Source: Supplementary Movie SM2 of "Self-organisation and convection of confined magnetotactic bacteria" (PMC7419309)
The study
The authors fill square glass capillaries with a concentrated suspension of Magnetospirillum magneticum AMB-1, bacteria that carry a permanent magnetic moment and align with magnetic fields. They apply a uniform field normal to a capillary wall and film the population. Cells were selected for motility and one preferred swimming polarity; a minority of opposite polarity and some non-motile or dead cells remain.

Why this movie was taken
It appears to be one of the experimental recordings of a suspension under the field. It is a single greyscale microscope view, with no fluorescent marker described. The capillary runs horizontally; the suspension lies between the upper and lower walls, and the field axis is presumably vertical in the image. Experiments generally used about 2 mT and acquisition at 10 frames per second; the file contains repeated frames, so real timing is unsure. Capillary size and the moment of field switch-on are not stated for this file. Scale bar 100 µm.

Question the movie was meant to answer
How is the bacterial population distributed in the capillary over time when a magnetic field is applied across it?

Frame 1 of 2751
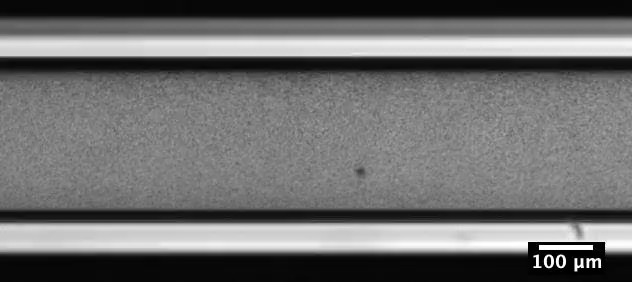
This is a crowded population of *Magnetospirillum magneticum* AMB-1 confined between glass walls. From other work, each cell is a helical swimmer a few micrometres long, driven by a rotary flagellum at each pole. Inside it, membrane-bound magnetite crystals, the magnetosomes, are held in a chain along the cell axis by a cytoskeletal filament. The chain acts as a compass needle: an external field turns the whole cell passively, even a dead one, while the flagella supply the propulsion. In nature, this alignment combines with oxygen sensing to help cells find low-oxygen layers.

Here the field should point most swimmers at the same wall, with the opposite-polarity minority heading the other way and non-motile cells left behind. The experiment asks where the population goes when swimming drives it against a wall, and whether the flows that crowded swimmers generate reorganise it.

For now the cells fill the lumen almost evenly, as a fine grain without clusters, plumes or a cleared zone. The grain is slightly darker and coarser toward the upper wall, perhaps an early cell excess, though uneven illumination or focus could do the same. Dark refraction at the glass edges may hide cells touching the walls. One frame cannot show swimming or whether the field is on.

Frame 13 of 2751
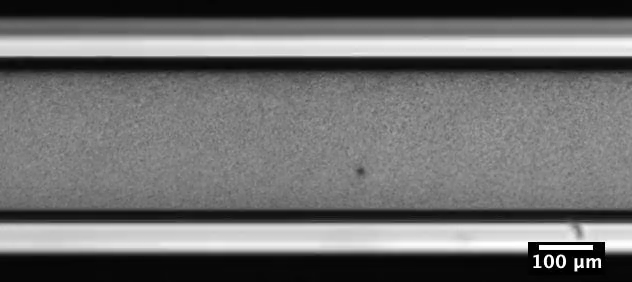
The population has not redistributed: the cells still fill the lumen from wall to wall, with no layer, cleared zone or plume. The fine grain rearranges from frame to frame, as expected if swimmers are continually entering and leaving the focal plane, but single cells cannot be followed, and Brownian jostling or video compression could contribute. No common drift toward either wall is visible.

That fits the short interval. If each frame is a new exposure at 10 per second, about one second has passed. AMB-1 typically swims at a few tens of micrometres per second in other work, so even well-aligned cells would need several seconds to cross this lumen of roughly 250 µm. The field may therefore be off, or on too briefly to have moved the population. The slightly darker upper zone has not grown, which weakens the suggestion of an early cell excess there and favours uneven illumination or focus.

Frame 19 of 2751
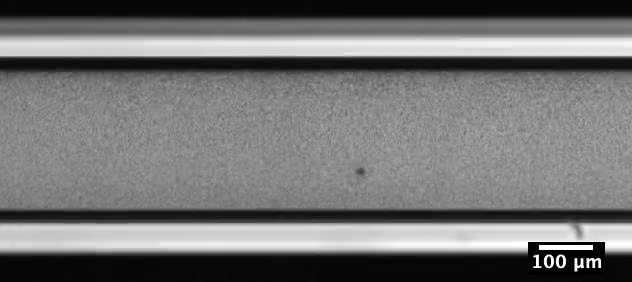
The cells have probably just aligned with the field, although the population has not yet redistributed. The suspension pales by about 4% by frame 16, with more to follow by frame 19, and in the same few frames its grain, which had no preferred direction, becomes drawn out across the lumen, along the presumed field axis. The glass walls keep their brightness, so this is not a lamp change, and both changes are far larger than the frame-to-frame flicker. In other work, turning magnetotactic cells with a field changes how much light a suspension scatters, so reorientation can lighten the lumen without any loss of cells. A field of about 2 mT should overcome rotational Brownian motion and turn each magnetosome chain, with its cell, within about a second or less, whereas swimming to a wall takes seconds. Switch-on near frames 12-16 is therefore likely, although nothing in the movie reads out the field itself.

The cells still occupy the lumen from wall to wall, with no wall layer, depleted zone or plume. The single dark speck, probably debris or a clump, stays in place, but it may be stuck to the glass and so says nothing about flow.

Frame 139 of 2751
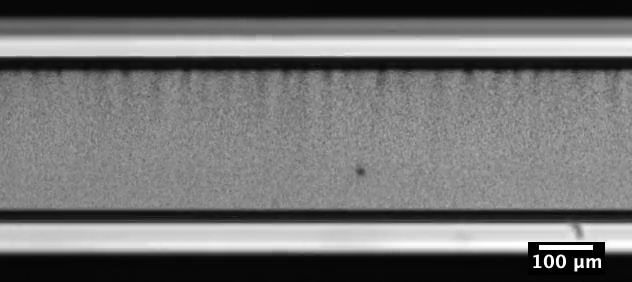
Field-guided swimmers have now reached the upper wall, and the layer they form there is breaking into plumes. Cells darken the wall edge in patches by about frame 79, then form a row of short fingers roughly 30-50 µm apart. By now the fingers are uneven, and the longest reach several tens of micrometres into the lumen. The first darkening comes some 50-60 frames after the probable alignment. If these frames are a tenth of a second apart, a cell swimming at the 44 µm/s measured for AMB-1 in growth medium (PMC11293504) could cross most of the lumen in that time. A strip within about 25 µm of the lower wall pales, consistent with cells leaving it, and no comparable layer forms there. The rest of the lumen does not clear. This supports alignment and one dominant polarity.

Probably the field holds arriving cells nose-first against the glass while their flagella keep driving fluid backward, away from the wall. Slightly denser patches would pump harder, draw in neighbours along the wall and grow, with jets carrying cells outward. Flow itself is not resolved here, and gravity or cell-cell magnetic attraction cannot be excluded.

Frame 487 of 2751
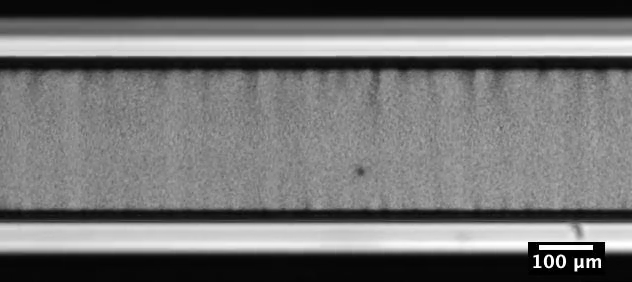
The swimmers are no longer simply packing against the upper wall: the wall layer has organised into fewer, stronger plumes, and the pattern now spans the lumen. Many short fingers fade or blur together, while a few persist, thicken and lengthen, mostly after about frame 313; the longest now reaches roughly 80 µm into the lumen. Pale, cell-poor lanes between the plumes run nearly from wall to wall.

Probably each strong plume draws wall-held cells sideways from its neighbours. Cells in its outward jet would still swim toward the upper wall but be held back or carried away, concentrating there. Fluid returning between plumes would speed cells wallward, thinning the lanes. Flow itself remains unresolved.

Cells now collect at the lower wall too. Small dark tufts first appear along it at about frames 300-340 and are distinct by frame 421, breaking up the pale strip that had opened there. They form well after the upper-wall layer, perhaps because opposite-polarity swimmers are few and build a weaker layer, or because the jets deliver cells there.

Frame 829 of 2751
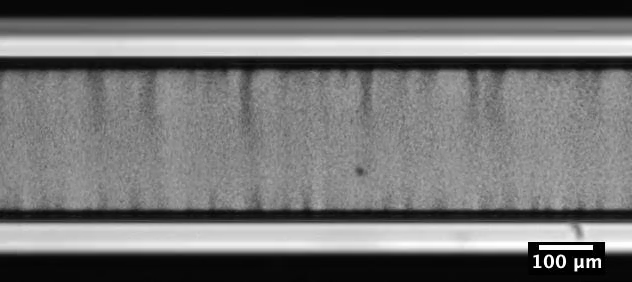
The swimmers keep gathering into fewer, stronger plumes, so the pattern is coarsening, with weaker plumes losing out. By about frame 658 a few plumes dominate the upper wall. Most persist to the end of the interval, often 100-200 µm apart, and the longest reaches more than 100 µm into the lumen. One just right of the speck's position fades, while two on the left drift closer together. Another close pair stays separate, so merging is not inevitable at this spacing.

Probably the inflow feeding each strong plume draws wall-held cells along the glass and starves weaker neighbours. Plume length may be set where the outward jet weakens enough for cells to swim back to the wall; neither movement is resolved.

The lower-wall tufts also grow into short, inward-pointing fingers. Many do not lie beneath plumes, which favours opposite-polarity swimmers undergoing the same instability over jet-delivered cells. Their smaller size would fit a minority.

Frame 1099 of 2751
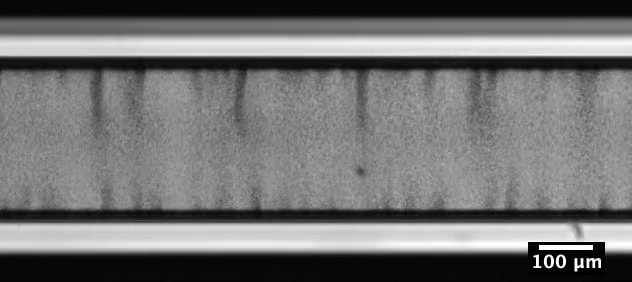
The upper-wall swimmers have settled into a slower phase: the dominant plumes mostly hold their places and concentrate more cells rather than multiply. The leftmost plume darkens most, and the strongest now reach about 120 µm, nearly half the lumen, with little further lengthening. That fits a balance between an outward jet and cells swimming back toward the wall, though neither is resolved.

Coarsening continues locally. The second plume from the left moves some 15-20 µm toward its stronger neighbour and grows more diffuse, as expected if the neighbour's inflow draws on it. The close pair farther right keeps two roots, but their outer parts blur together. New supply is not exhausted, since a broad, faint plume strengthens near the right edge.

The lower-wall fingers also become taller and darker, though not clearly fewer, and several of the largest now stand close below upper plumes, slightly to one side. This weakens my earlier argument from misalignment: opposite-polarity cells may still build them, but flow from the upper plumes could help position or feed them.

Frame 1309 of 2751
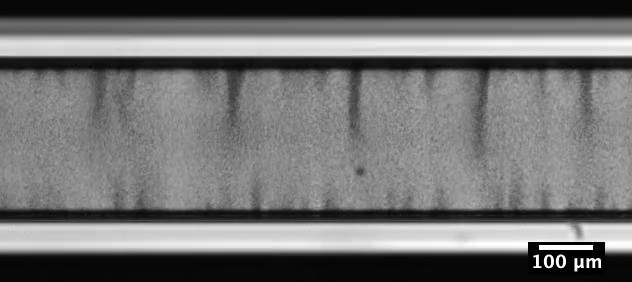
The upper-wall swimmers are still coarsening by fusion. The close pair right of centre merges into one root by about frames 1204-1239, then tightens, darkens and lengthens to about 160 µm. Its separate state was therefore only a delay, and 120 µm was not a fixed limit. Pooling more wall-held cells probably strengthens the outward jet, letting it carry cells farther before they swim back.

The far-right plume also condenses into a narrow column, while the two central plumes shift 10-15 µm left. The leftmost plume pales and grows diffuse, with its neighbour still leaning toward it, so dominance is reversible; either could instead be drifting out of focus. The main plumes now stand about 200-250 µm apart, close to the lumen's width, which suggests that confinement sets the size of the circulation.

Lower-wall fingers persist without strictly tracking upper plumes: one stays put as the plume above moves away. Possibly, descending jets push lower-wall cells aside.

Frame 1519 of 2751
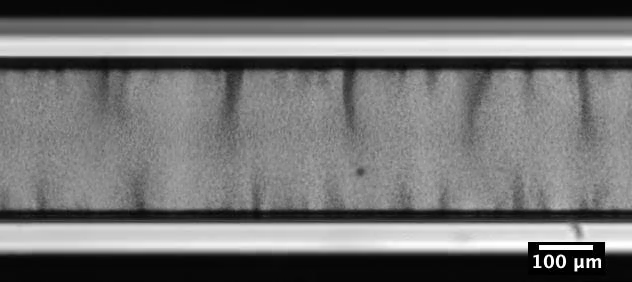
The upper-wall swimmers are still exchanging cells between plumes, and a plume formed by fusion is not guaranteed to keep its dominance. The merged plume right of centre broadens, pales and shortens to about 130 µm, while its outer part shifts 15-20 µm left and its root stays near its old place. This weakens my suggestion that pooling cells sustains a longer jet, although movement out of the focal plane could contribute. The central plume bends the other way: its root creeps about 10-15 µm left ahead of its tip. Such opposite bends probably reflect local sideways flows rather than one drift of the whole suspension. The far-right plume darkens and narrows, and the leftmost pair becomes a short, diffuse tuft.

Lower-wall swimmers now coarsen by fusion too. On the left, one finger moves about 30 µm along the glass into a stationary neighbour, producing a taller finger, and a smaller pair right of the speck also joins. This supports a shared clustering process at both walls.

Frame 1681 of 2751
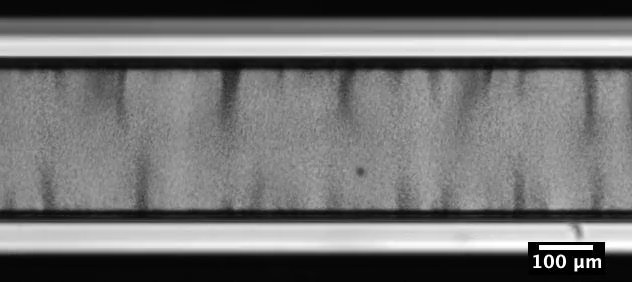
The swimmers at both walls keep reorganising, and strength now shifts between plumes rather than rising everywhere. Upper-wall cells revive the leftmost tuft: its right-hand strand sharpens and lengthens to about 100 µm, while the left strand spreads into a pale patch. The second main plume darkens at its root but shortens. The central plume fades and shortens, and the fused one pales further and slants more, its outer part trailing left of the root. Probably changing inflow and sideways currents redistribute cells, though blurred plumes could also be moving in depth.

Lower-wall cells gain locally: the tall left finger reaches roughly 100 µm, while the one left of the speck disperses. Small tufts near the right edge consolidate into one finger almost beneath the far-right plume, whose root shifts 10-15 µm right, toward it. That weakens my suggestion that descending jets push lower-wall cells aside; the opposing jets might instead share a circulation that holds them slightly offset.

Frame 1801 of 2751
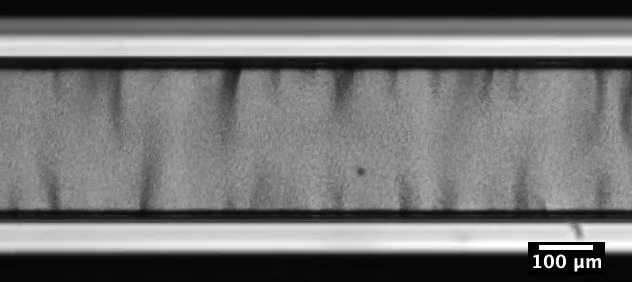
The upper-wall swimmers near the right edge are being drawn toward a stronger neighbour. As a dark plume enters from beyond the field of view, the far-right plume's root slides about 20 µm toward it, then pales and narrows while its outer part trails behind as a diffuse haze. A root that leads its tip fits inflow along the glass pulling wall-held cells first, although that flow is not resolved. I linked this plume's earlier shift to the lower finger, but the newcomer is a better explanation. The lower finger also moves right, by about 10 µm, and fades, so the two may still share a circulation.

Elsewhere, the central plume shrinks to a short, broad wedge and the fused one loses most of its outer part, while the second main plume stays dark but slants as its root moves right. Lower-wall cells thicken the finger right of the speck. The two left fingers lean toward opposite sides, which suggests local currents, but most lower fingers also shift right by about 5-10 µm, a first hint of a shared drift along that wall. Coarsening has become continual turnover.

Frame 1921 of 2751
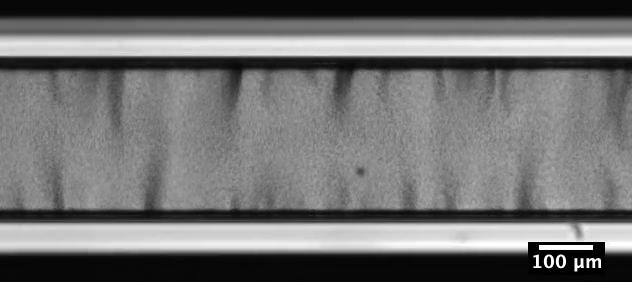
The upper-wall swimmers near the right edge complete the fusion begun earlier. The far-right plume's root slides about 20 µm farther toward the newcomer, the pale lane between them closes at the wall first, and by frames 1901-1921 they form one broad wedge. This strengthens the idea that inflow along the glass collects wall-held cells. Small tufts beside the second and central main plumes also move 10-20 µm toward these stronger neighbours, and a strand right of the old fused plume closes on its remnant. The central plume darkens again, while the second shortens.

Lower-wall fingers nearly all shift about 5-15 µm to the right, whereas the main upper plumes in mid-field hold their places. This continues and strengthens the hint of a weak drift along the lower wall, from slow capillary flow or a slightly tilted field, in addition to any local currents. The large finger right of the speck grows taller as the small tuft beside it fades, possibly absorbed.

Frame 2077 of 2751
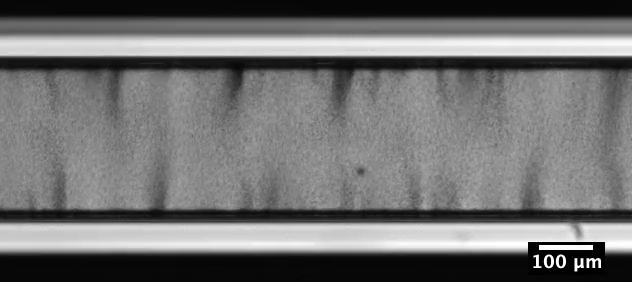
The upper-wall swimmers near the right edge, having fused, now form a long column rather than a compact wedge. It lengthens from about frame 1973 while its outer part swings left, and the lower finger beneath moves roughly 10-15 µm right. By frames 2025-2051 the two overlap in a faint band spanning the lumen. This favours shared circulation over descending jets simply pushing lower-wall cells aside, although the two could lie at different depths and overlap only in projection.

Elsewhere, pooling does not mean reach: the second main plume keeps a dark, compact root but its outer part shortens, and the leftmost one also retracts by roughly 30-40 µm. The strands right of centre blur into haze. Probably their outward jets weaken, letting cells swim back to the wall.

Most lower-wall fingers keep creeping right by 5-20 µm, while the central upper plume stays put. This supports an added drift along the lower wall; one small finger there closes on its slower neighbour without yet fusing.

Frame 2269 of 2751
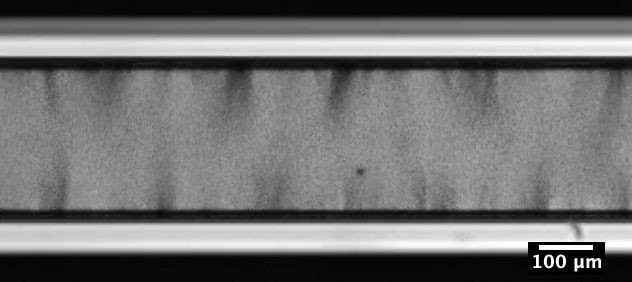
The swimmers at the right edge lose the lumen-spanning band: it persists until about frame 2173, then the upper column pales and its visible tip retreats to mid-lumen while the lower finger fades and shifts about 13 µm farther right. The column's root stays in place, so any coupling across the lumen was temporary. Weaker jets or growing misalignment could break it, but so could movement in depth.

Lower-wall cells continue to fuse. A small tuft closes on the tall left finger, and the pair left of the speck, one member of which was catching its slower neighbour, becomes one broad, diffuse finger. Most others creep right by roughly 8-17 µm, consistent with the added drift.

Upper-wall cells trade strength again. The second main plume broadens and regains a hazy outer part; the one to its left dissolves into a pale patch as a strand farther left sharpens. The haze right of centre gathers toward one darker strand. Turnover thus continues, without approach to a single final plume.

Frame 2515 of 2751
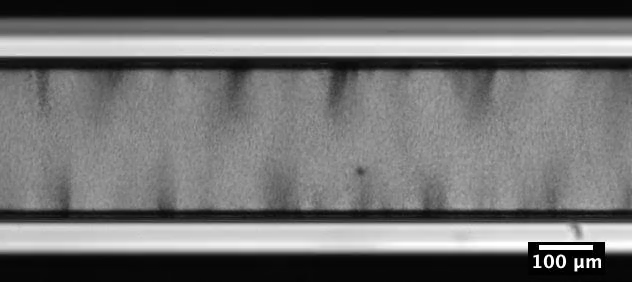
The lower-wall swimmers are still coarsening by fusion: right of the speck, the left member of a close pair creeps about 15 µm toward its nearly stationary neighbour, and the two share one compact finger by frame 2515. The broad finger left of the speck, formed by an earlier fusion, darkens, so its pooled cells remain together.

Most lower fingers again shift right, by roughly 5-25 µm. At the upper wall, the central root stays put while the leftmost strand sharpens and moves about 15 µm left. A capillary flow should push both walls' cells the same way, so a slightly tilted field, sending opposite-polarity swimmers in opposite directions, now looks more likely than when I first raised both options. A neighbour out of view could also attract the left strand.

The right-edge column loses its distinct root and becomes broad haze by about frame 2392, either dispersing or leaving the focal plane. The strand right of centre, in contrast, gathers into a darker wedge, so turnover continues.

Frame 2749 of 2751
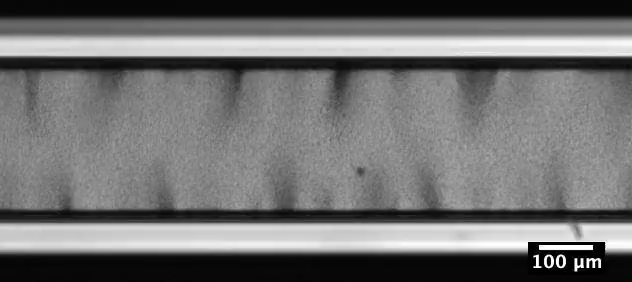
The swimmers are still exchanging cells among unequal plumes at both walls as the recording ends, with no single final plume and no stationary pattern. At the upper wall, the wedge right of centre fills in on its left and lengthens to about 100 µm, as expected if inflow along the glass gathers its scattered strands. The leftmost plume slides about 20 µm farther left, while the central plume nearly keeps its place and a small tuft forms to its right.

Lower-wall cells also continue to move: the finger under the speck shifts about 20 µm right and broadens, and the rightmost one moves about 10-15 µm. Several lower fingers now trail left of their roots, but so do the central upper plumes. This mirrored lean weakens my preference for a tilted field, since one shared axis should give parallel leans; currents within the lumen probably contribute.

The field therefore seems to sort cells by polarity toward opposite walls, where collective flow probably keeps gathering and redistributing them.

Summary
AMB-1 cells carry a magnetosome chain that a field turns like a compass needle, while flagella drive swimming. Times are frame numbers, because real timing is uncertain. Cells began evenly spread, without a preferred direction (frames 1-11). Between frames 11 and 31 the suspension paled by about 9% and its grain became drawn out across the lumen while the glass kept its brightness, so the field probably came on near frames 12-16. By frame 79 swimmers had gathered at the upper wall, and by 139 their layer had broken into fingers 30-50 µm apart. Smaller tufts appeared at the lower wall from about 300-340, probably built by the opposite-polarity minority. By 487-829 fewer, longer upper plumes remained and the lower tufts had grown into fingers. By 1309 the main upper plumes stood 200-250 µm apart and the longest reached about 160 µm. Growth then gave way to turnover, with plumes sliding, fusing, fading and reappearing until frame 2749. Probably, wall-held cells push fluid away from the glass, and the inflow replacing it gathers neighbours into plumes. In droplets, magnetotactic bacteria accumulated against the surface by a field do drive recirculating flows (PMC6841940). Single cells and flow were not resolved here, so this mechanism is inferred.

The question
The movie answers partly. It clearly shows an even population (frame 1) becoming concentrated in patches at the upper wall (79-139), then in plumes separated by paler lanes (487-1309). A weaker set starts at the lower wall (from about 300-340) and grows (487-1309), and both keep rearranging without a steady pattern (1519-2749). Many cells remain between plumes, so the lumen never empties. The movie does not establish how many cells occupy each region, because darkness also depends on orientation and focus and the glass edge hides the wall. Switch-on is inferred from the cells, not read out; another recording of the study shows the same paired paling and alignment before its plumes form. The polarity of cells at each wall and the flow are not shown, and the apparent field-off baseline lasts only about 11 frames.

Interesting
1. Plume roots slide along the glass into stronger neighbours, often ahead of their tips (frames 1681-1921). Inflow at the wall may collect cells. The movement is clear, the cause moderately likely. Tracer beads could map the flow; non-motile magnetic cells should form no plumes if swimming drives it.

2. Fusion does not secure dominance. The pair right of centre fused by 1239 and lengthened by 1309, then weakened by 1519-1801. Plumes may lose cells through their jets faster than they recruit them, though movement in depth could mimic this. I am moderately sure. Labelling a few cells and imaging in depth would measure exchange.

3. The two walls drift differently. Two central upper roots crept about 30-65 µm left between 487 and 1801, then nearly stopped. Lower fingers mostly creep right from about 1700-1800, by some 20-70 µm by the end, and late on the leftmost upper strand moves left. A tilted field, capillary flow or shared circulation could contribute; because upper plumes and lower fingers finally lean the same way, confidence in any one is low. Tilting the field deliberately, reversing it and tracking beads would separate them.

